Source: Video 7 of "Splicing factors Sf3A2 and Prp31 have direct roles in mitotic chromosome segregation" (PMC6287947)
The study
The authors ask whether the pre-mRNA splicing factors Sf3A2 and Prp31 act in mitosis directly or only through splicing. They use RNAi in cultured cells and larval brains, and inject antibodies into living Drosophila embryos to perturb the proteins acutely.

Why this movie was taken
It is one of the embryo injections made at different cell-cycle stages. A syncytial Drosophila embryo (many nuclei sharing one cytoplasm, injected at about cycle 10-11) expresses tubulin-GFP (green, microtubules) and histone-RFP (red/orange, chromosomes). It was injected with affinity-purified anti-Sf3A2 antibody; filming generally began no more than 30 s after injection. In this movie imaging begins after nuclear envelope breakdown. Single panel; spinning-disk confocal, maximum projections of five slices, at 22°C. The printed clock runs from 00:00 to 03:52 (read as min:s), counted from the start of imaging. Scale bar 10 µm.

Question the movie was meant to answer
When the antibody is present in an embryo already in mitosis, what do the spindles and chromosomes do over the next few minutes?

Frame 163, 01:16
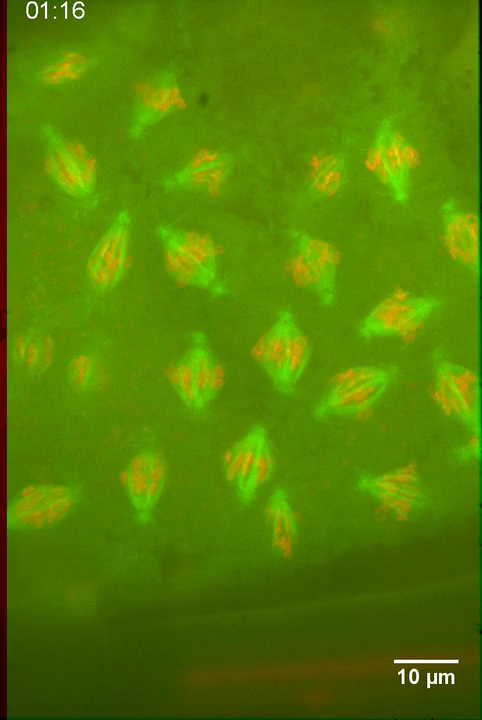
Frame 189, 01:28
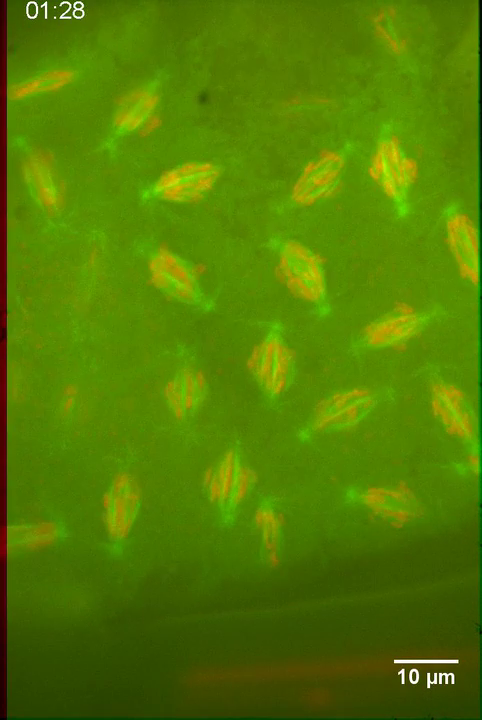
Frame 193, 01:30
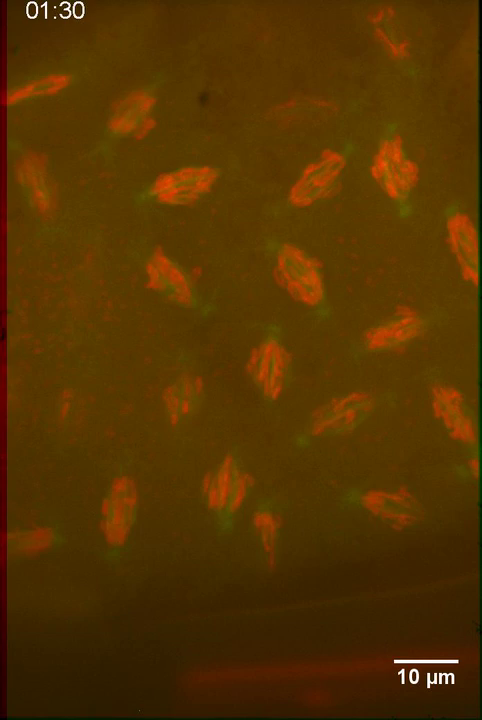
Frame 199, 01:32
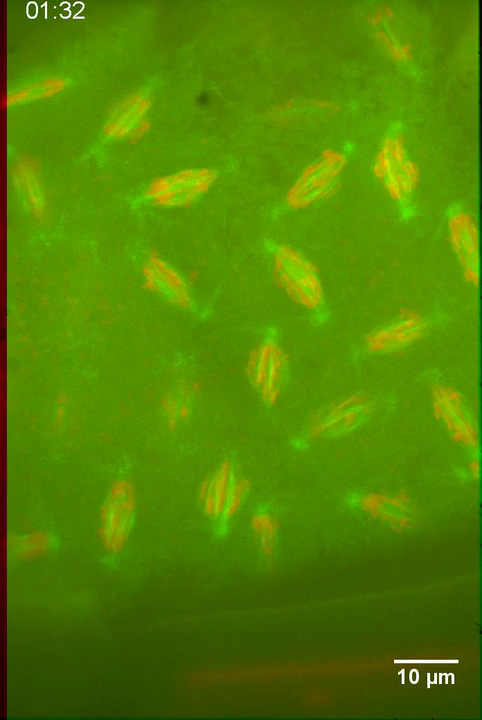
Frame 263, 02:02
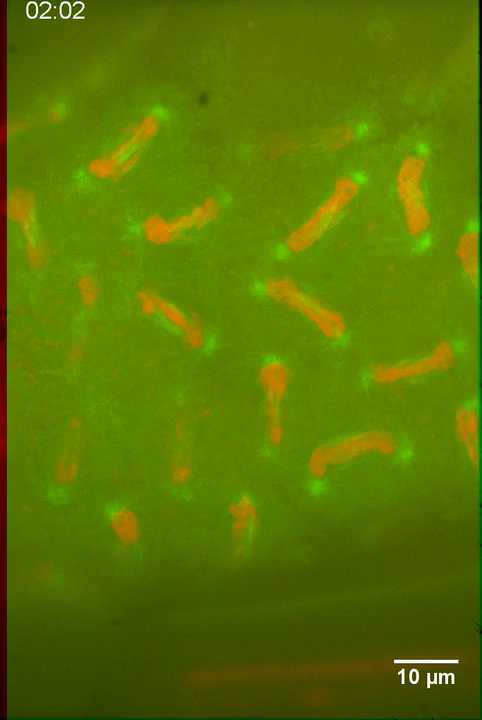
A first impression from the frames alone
Chromosome ends reach the poles while chromatin stays continuous from pole to pole, as if arms fail to part rather than kinetochores failing to pull. Frames: from about 01:12 the histone-RFP stretches into lengthwise strands. By about 01:46 masses gather near both poles, yet thick chromatin still spans the equator at 02:02-02:18. Chromatin lengthens (earlier notes: about 9, 12, then 15 µm) while pole spacing grows little. Several parallel strands are involved, not one lagging chromosome. Inference: poleward pulling works and many chromosomes are held along their arms, by persistent catenation, residual cohesion, incomplete condensation or unfinished replication. Merotelic attachment is less favoured because it usually leaves discrete laggards. This gives a more specific fault than 'defective anaphase', and it appears within minutes of injection.

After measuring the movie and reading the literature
Chromosomes stretch pole to pole, then part late
In one fly embryo injected with anti-Sf3A2 antibody during division, chromosomes in 9 of 12 measured nuclei still spanned the spindle middle as thick cords about a minute into separation, against 0 of 8 in one control embryo; the five cords followed later all thinned, and the cause is untested.

What cannot be tested comes first: no kinetochore or linkage marker, and no control injected at the same stage, is available. So the proposed cause, stuck arms with intact pulling, is undecided.

What is seen is real. After anti-Sf3A2 injection in mitosis, chromosomes leave a loose plate, draw into parallel strands and form thick cords with a mass near each pole. Tubulin bleed-through does not explain it. Mock-injected chromosomes also form pole-to-pole strands early in anaphase, but these clear. About a minute after onset, 9 of 12 measured nuclei in the injected embryo were still bridged, against 0 of 8 in the mock; with lobes 9-10 µm apart in both embryos it was 9 of 12 against 0 of 8 as well, using the earlier mock frame. Other background and width settings gave 8-10 of 12 and still 0 of 8. Matched by pole spacing, equatorial signal was 0.63 (n=6) against 0.29 (n=5). Three of 12 nuclei went against the rule.

Two parts of the description fail. Poles move from about 10 to 16 µm, so elongation supplies much of the stretch. And the cords do not last: 5 of 5 joined pairs followed had thinned below 0.4 by frames 428-446.

Other movies are mixed. Anti-Prp31 video 6 shows shorter bridged masses (6 of 7, 5 of 5); in video 8 lobes are too close for a fair test. The same antibody given before envelope breakdown gives scattered chromosomes, without cords.

I infer weakened kinetochore coupling plus exit from a short spindle before arms clear. Poleward redistribution is slower and less complete than in mock (0.53 to 0.82 in about 44 s; 0.50 to 0.92 in about 18 s), and chromosomes are misaligned beforehand. But excess bridging at matched spacing is not explained by spindle length, so arm linkage stays open. Condensin loss gives similar thick bridges; Topo II inhibition in metaphase gives mostly fine ones. Small spindles can still separate sisters.

The paper shows this movie's dumbbells as stills, reports segregation failure, and attributes it to kinetochore and checkpoint defects. Labelled antibody enters the spindle region in prometaphase. Left as new is only the bridge measurement and the late thinning. These are claims about one injected and one control embryo, with hand-picked nuclei and a focus jump near frame 238. A centromere marker and a same-stage control would decide the cause.

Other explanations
1. Arms fail to part (catenation, cohesion, condensation) with normal pulling, about 20%. FOR: many parallel strands; 9 of 12 versus 0 of 8 bridged at similar lobe separation; condensin I loss in syncytial embryos gives thick bridges or a fused mass. AGAINST: slow and incomplete poleward redistribution; misalignment before anaphase; metaphase Topo II inhibition alone gives mostly fine bridges with normal centromere separation; 5 of 5 followed cords thin later (slow decatenation would still fit). Not excluded.
2. Premature exit/decondensation alone with normal attachments, about 15%. FOR: microtubules fade while chromatin spans the equator; the paper raises premature decondensation. AGAINST: chromosomes were misaligned first, and the paper measures a longer metaphase.
3. Injection, light, batch or display effect, about 5%. FOR: the only control was injected before NEB; one embryo each. AGAINST: paper states 10 embryos per antibody and a different phenotype with anti-Dgt6; bleed-through excluded.

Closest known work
PMC6287947 (source, opened): same movie and same segregation failure, read as kinetochore-microtubule/checkpoint. Left as new: only the bridge measurement and late thinning.
PMC5451211 (opened, passages): nearest look-alike outside the source; condensin I cleavage in syncytial embryos gives a fused mass or very thick bridges; Topo II inhibition in metaphase gives mostly fine ones. Differs in target and has a Cid marker.
PMC2525683 (opened, passages): Topo II loss in S2 cells gives bridges and centromere non-disjunction; cites anti-Topo II injection in embryos.
PMC9671068 (opened, passages): ER disruption in syncytial embryos gives small spindles that still separate sisters, daughters closer.
Venkei et al. 2011 (mis12/Kmn1): only as cited by the source; not found or opened.

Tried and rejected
Bleed-through and short spindle alone rejected as full explanations. First profile run had misplaced poles and out-of-focus spindles (fill above 1; some injected ratios as low as 0.15-0.32 and one mock 0.95 at frame 101); superseded by a check, whose n is smaller and selected, and by a check, which needs no poles. Midzone tubulin contrast differs only modestly (1.07 versus 1.16). Video 8 profile not usable as a matched test because lobes are about 3 µm apart. Video 5 judged by eye. Whole-field fate count not done: drift, focus change and crowding make identity unsafe. Searches for splicing factors with decatenation and for embryo kinetochore/checkpoint bridges found no direct match.

